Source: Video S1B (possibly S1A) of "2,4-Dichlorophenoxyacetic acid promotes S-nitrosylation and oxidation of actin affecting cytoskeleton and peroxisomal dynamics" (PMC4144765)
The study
The authors spray Arabidopsis thaliana plants with 2,4-D, a synthetic auxin used as a herbicide, and examine reactive oxygen species, nitric oxide, the actin cytoskeleton and organelle movement in the leaves.

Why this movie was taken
The S1 pair lets peroxisome movement be compared in leaf epidermal cells of control plants (S1A) and plants treated with 23 mM 2,4-D (S1B); the paper assessed movement after 72 h of treatment. Plants express GFP-SKL, a GFP carrying a peroxisomal targeting signal, so peroxisomes are green; nothing else is labelled. One panel, confocal microscopy of leaf pieces. The methods describe 20-frame movies and give five frames per second, without making clear whether that is the recording or playback rate. No clock or scale bar is visible in the frames supplied.

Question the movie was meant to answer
How do peroxisomes move in these epidermal cells, how far and how fast, and do they all behave alike?

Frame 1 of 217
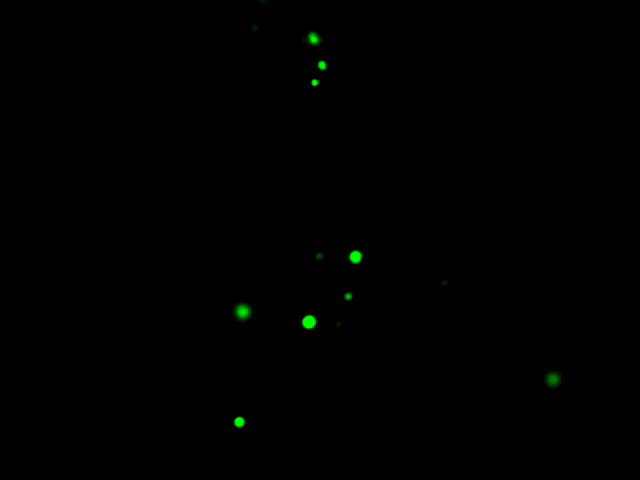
Peroxisomes in leaf epidermal cells are the only labelled parts of this system. GFP-SKL carries a C-terminal targeting signal that, from other work, the receptor PEX5 recognises and delivers into the peroxisome matrix. These organelles oxidise fatty acids and both make and destroy hydrogen peroxide. In a mature epidermal cell a large vacuole typically presses the cytoplasm into a thin cortical layer crossed by strands, and there myosin XI motors and the streaming they drive move peroxisomes along actin. Typical peroxisomes alternate runs with pauses, during which they may be tethered to ER or chloroplasts. The experiment asks whether 2,4-D, which can raise reactive oxygen species and affect actin, changes that traffic; whether this leaf was treated is not confirmed.

At this moment about a dozen peroxisomes are sparsely scattered, mostly compact and round, with no long tubular extensions. Signal confined to them, with no visible cytosolic haze, suggests GFP import is working, although dim cytosolic GFP could fall below the display threshold. Three peroxisomes lie in a short file, perhaps sharing a strand or cell edge. The soft, faint ones probably sit outside the focal plane, so brightness and apparent size are poor guides to real differences. One frame cannot show which are moving.

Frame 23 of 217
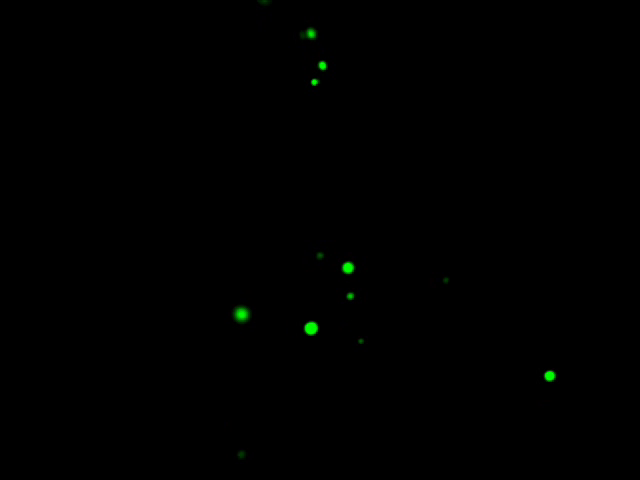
Peroxisomes in the same field are behaving differently, which argues for local transport or tethering rather than sample drift or one shared stream. In the file of three, the lower two stay put while the third shifts slightly, so if they share a strand, it is not carrying them along together. The lowest peroxisome moves about three of its own diameters, mostly early in the interval, and dims, probably as it leaves the focal plane. A small, faint one advances just as far, about seven of its own much smaller diameters, at an even pace. Of the two brightest in the central group, one makes most of its move early and nearly stops, while the other starts late. The peroxisome near the edge sharpens into focus, moves about one and a half diameters away, then comes back to within half a diameter of where it began.

Short runs, pauses and a reversal fit myosin XI engaging and releasing actin, with contacts to ER or chloroplasts perhaps holding the still ones, but neither is labelled. Slow cytoplasmic flow or passive jostling could explain the smallest shifts. Without a reliable time base or scale, speeds cannot be assigned.

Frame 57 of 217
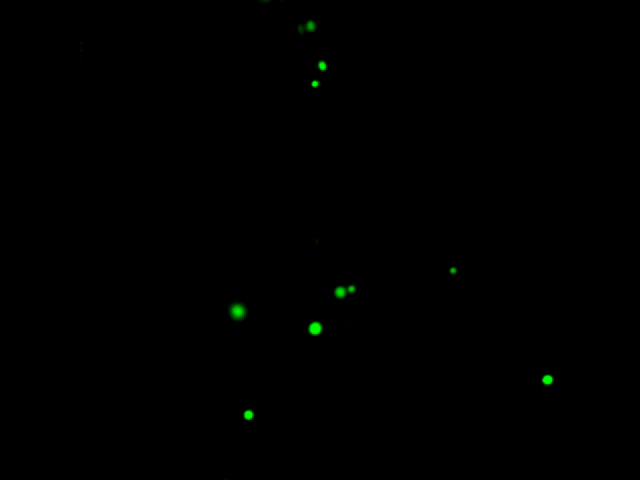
Peroxisomes continue to move in individual bursts, and the two lower members of the file of three hold nearly still through a second interval, which strengthens the case for persistent tethering. The lowest peroxisome, faint before, returns to focus as it travels more than four of its diameters toward the central group; its fastest stretch comes mid-interval, then it slows sharply. The upper bright one of the central group, at first still, sets off in the opposite direction during that fastest stretch and speeds up as the lowest slows, ending beside a small peroxisome that itself shifts about one diameter.

Opposed, staggered runs fit myosin XI on differently oriented actin tracks better than one bulk flow, though separate local streams remain possible. The new pair may be touching or merely overlapping in depth; both stay distinct. The small, faint peroxisome that had been advancing creeps, then jumps about six of its diameters in one step and is lost from view. A second faint one drifts about three diameters and all but vanishes. Both probably leave the focal plane, since others brighten and bleaching alone would not do that.

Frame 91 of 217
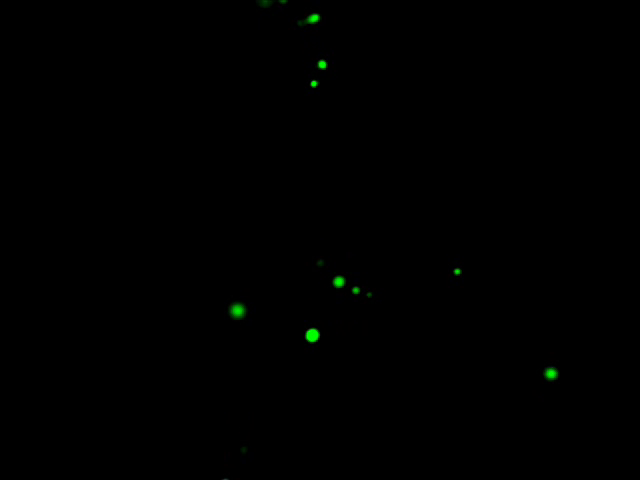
Peroxisomes keep switching between running and resting, and at least one reverses. The lowest peroxisome, which had been moving toward the central group, now heads back, slowly at first and then faster, fading as it probably leaves the focal plane. A return trip suggests a switch between oppositely oriented actin filaments or local streams rather than one fixed track.

The central pair was not a lasting attachment: the small peroxisome slips around its larger neighbour and separates from it, while the larger one backs up about one diameter and slows. A faint peroxisome comes into view close to where the fast faint one was lost, and is probably the same organelle returning to focus; it approaches the small one, then nearly stops without merging. The lower two members of the file remain almost fixed, as expected of tethering, while the third creeps away from them.

That third peroxisome becomes elongated, with a dim link toward a faint neighbour, and the two creep together. This could be a peroxule, a thin extension reported under oxidative stress in other work (PMC4740372), but overlap of two peroxisomes or motion during the scan would look similar.

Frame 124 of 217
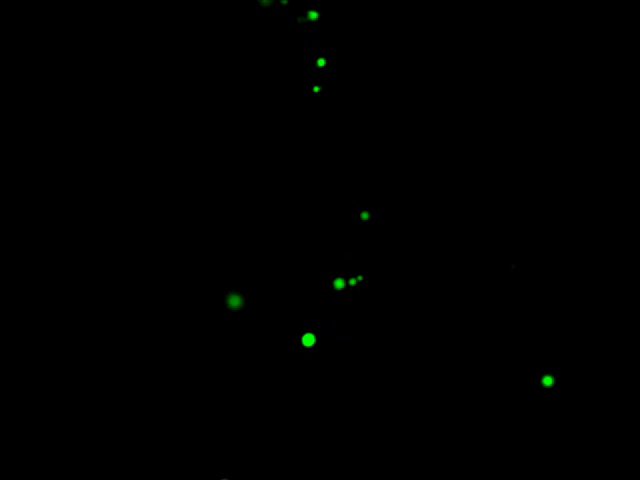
Peroxisomes still move individually, and the contrast is now sharper: the small isolated one to the side of the central group makes the longest run, about eight of its diameters in a nearly straight path, while most others shift by about one diameter or less. It slows as it fades, probably leaving the focal plane. A sustained run like this fits myosin XI on an actin bundle or a fast local stream. Another peroxisome comes into focus above the group and heads toward it.

In the group, the larger peroxisome barely shifts while its small neighbour closes on it again. The fainter one lingers, then moves quickly to the small one's side late in the interval. All three stay distinct, so this shows clustering, not fusion.

The lowest member of the file creeps about one diameter away from its neighbour, weakening my case for lasting tethering. The elongated peroxisome rounds up, yet its dim neighbour shifts with it, which favours a physical link, such as a peroxule, over chance overlap, though shared cytoplasmic movement could do the same.

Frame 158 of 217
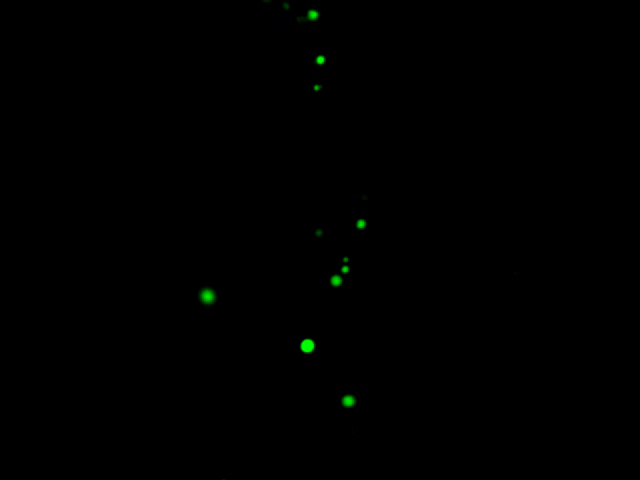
Peroxisome traffic continues as a few strong runs among near-resting organelles. A peroxisome enters from below the group, coming into focus as it runs toward the brightest one. It travels about seven of its diameters on a straight course in two nearly equal steps, as expected of myosin XI carrying it steadily along an actin bundle, or of a local stream. This is farther in real distance than the small isolated one went in the previous interval. It is probably a newcomer, since its path points back outside the field, well away from where the lowest peroxisome faded. The one to the left makes its largest step at the start, away from the group, then slows almost to a stop over a total of more than two diameters, so the two runs differ in direction and timing.

In the central group the faint peroxisome first shifts around the small one; later both advance together while the larger barely moves. This suggests a shared strand or brief contact, without fusion.

The peroxisome near the edge dims with little lateral travel, then disappears, probably in depth. In the file of three, displacements stay well under a diameter, so confinement still holds there. The dim link at the top persists, but with both partners nearly still it cannot test the peroxule idea further.

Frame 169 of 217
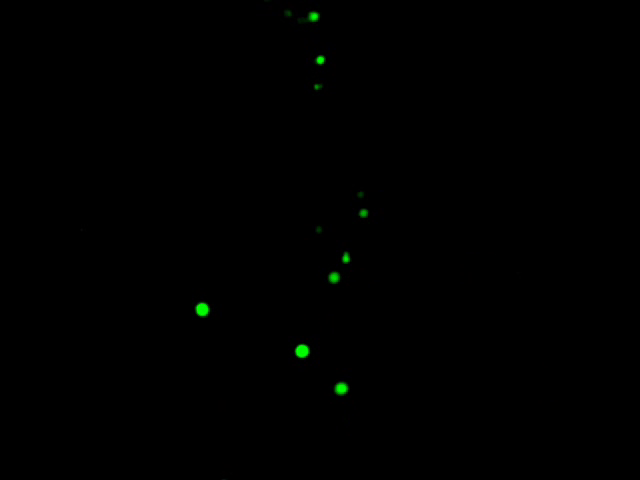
Peroxisomes keep moving separately over this single recorded step, mostly by about one diameter or less. The lowest keeps its heading toward the brightest one but covers less than half of its previous step, so a steady run is ending, as when a motor lets go or a stream weakens. The brightest shifts half a diameter sideways. The peroxisome at the left moves again, by just over one diameter and at right angles to its earlier path, ending the near-stop I described; it shrinks to a sharp disc as it brightens, as expected if it entered the focal plane. The one above the group backs off by more than a diameter toward a fainter one now brightening there. Nearby organelles heading in different directions still fit myosin XI on separate actin tracks, or small local streams.

In the central group, the small peroxisome leaves its larger neighbour and catches up with the slower faint one, making a pear shape. That could be contact or overlap in depth; fusion is not shown.

In the file, the lower two remain confined, and the lowest keeps a dim side lobe, perhaps an extension or a second peroxisome. The third and its dim projection both stay put, while a separate faint peroxisome farther off shifts about a diameter, so that movement does not weaken the case for a link.

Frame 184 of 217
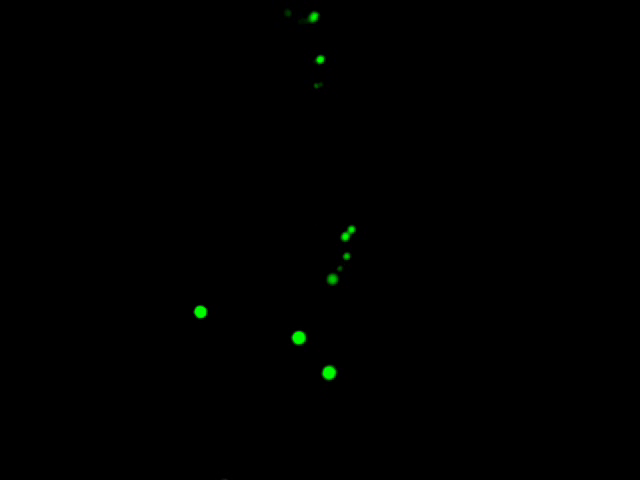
Two small peroxisomes above the central group now travel together. They first draw close as the upper one brightens and catches up, then both run almost four of their diameters toward the group, almost side by side. Such a matched run fits a shared actin bundle or local stream, possibly with brief contact, and qualifies the picture of purely individual movement. The lowest and the brightest head the opposite way, by about one and a half diameters and one diameter, while the one at the left and the group's larger member barely shift, so bulk drift cannot explain the pair.

The pear shape resolves into two peroxisomes, with the faint one now between the small one and the larger, so contact or overlap, not fusion, had joined them. The file stays confined; its dim lowest member now looks like two specks, perhaps separate peroxisomes.

The 217 frames hold only 20 distinct images, and the pair's whole run falls between two consecutive ones, so its course and any pause within it are unseen.

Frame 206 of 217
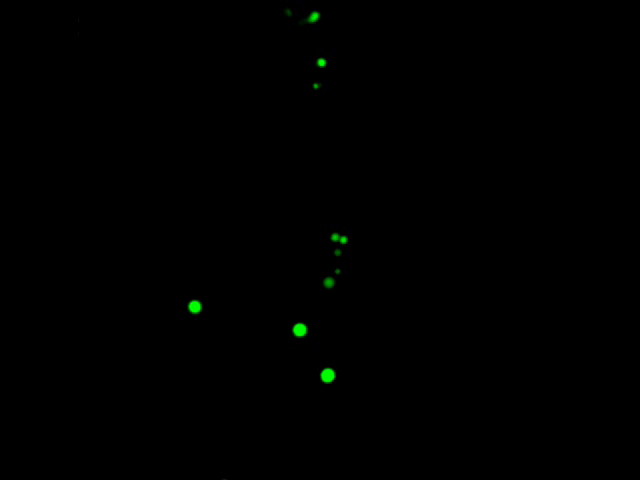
The two small peroxisomes that arrived together stay paired but stop advancing on the group. They swing sideways as the smaller comes round from above its partner to beside it, covering just over a diameter at first and then about half. Their spacing stays near one diameter throughout, which favours contact or a shared strand over chance overlap, though each could be pulled separately. They were seen to approach one another, so they are probably not daughters of a fresh division.

In the group, the small peroxisome moves more than a diameter, mostly sideways in step with the pair, and draws away from its faint neighbour, dimming as it probably leaves focus. That association was also temporary, and the shared sideways shift could reflect one strand or a local flow.

The brightest keeps its heading toward the group and slows, covering over half a diameter, mostly early, while the lowest turns back by about a quarter of a diameter. The left one shifts a similar distance to the brightest, then stops. Such short steps fit brief myosin XI pulls or local flow. The file remains confined, with a late, sub-diameter shift in its middle member, but its uppermost member is drawn out further toward its dim projection, as at frame 91.

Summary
Arabidopsis leaf epidermal cells import GFP-SKL into their peroxisomes. In other work, myosin XI and the cytoplasmic streaming it drives move these organelles along actin, while contacts with ER or chloroplasts can hold them. Actin, motors and contacts are unlabelled here. The 217 frames hold 20 distinct images, each repeated, with no reliable clock.

About a dozen peroxisomes moved, mostly separately. By frame 57 the lowest had run toward the central group while one of the group moved the opposite way. By frame 91 the lowest had turned back. Before frame 124 a small isolated one ran about eight of its diameters, and by frame 158 another had entered from below and crossed about seven of its larger diameters, the longest real distance. From frames 169 to 184 two small ones travelled together toward the group, and they stayed paired at frame 206. The brightest wandered about two diameters by frame 169, then came back to within one diameter of its start. The lower two of the file stayed within about one and a half diameters of theirs. Runs, pauses and returns fit motor-driven transport alternating with tethering, though local streams could contribute.

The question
The movie answers partly. The peroxisomes do not behave alike. The typical step between recorded images is about a fifth of a diameter, but the fastest tenth exceed one and a half. Some stay confined (file, frames 1 to 206), some go out and back (the edge one, frames 1 to 23; the brightest, frames 12 to 206), and a few run seven diameters or more (before frames 124 and 158). Opposite directions at the same time rule out sample drift as the main cause.

Distances can be given only in peroxisome diameters, and movement in depth hides part of each path. Speeds cannot be given without a scale and frame interval. The longest step of the runner, over three diameters, would be many micrometres per second if images were 0.2 s apart (plant peroxisomes are about 0.5 to 2 µm across, PMC4740372), far above mean peroxisome velocities of 0.6 to 1.5 µm/s in tobacco relatives (PMC4591342), so five frames per second is probably a playback rate. An effect of 2,4-D cannot be judged. The companion GFP-SKL movie shows smaller steps, but its treatment is equally unconfirmed, its zoom differs and parts of its images freeze and ghost.

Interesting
The uppermost file member carries a dim projection (frames 12 to 206) and is drawn out toward it at frames 91 and 206. Both creep the same way by about two diameters while a separate faint peroxisome nearby moves independently, which supports a physical link. This could be a peroxule, possibly related to oxidative stress. In cadmium-treated Arabidopsis, peroxisomes bearing peroxules were immobile, suggesting tethering (PMC7333514); this one was slow but not fixed. Confidence is moderate for the link and low for a peroxule, because two attached peroxisomes would look alike. Fast z-stacks with a peroxisomal membrane marker and a redox sensor would test it.

Small peroxisomes meet, travel together and separate without fusing (frames 124 to 206). They may share an actin bundle or touch briefly. Temporary association is fairly sure, physical contact is not. Imaging with labelled actin, plus optical tweezers to pull partners apart, would distinguish these.

The lower two of the file stay confined while others run, yet their spacing changes, so they are not rigidly joined. Each may have its own tether, or they may lie where actin tracks are sparse. Confinement is clear, its cause a guess. ER, chloroplast and actin markers, with latrunculin B to depolymerise actin, would help.

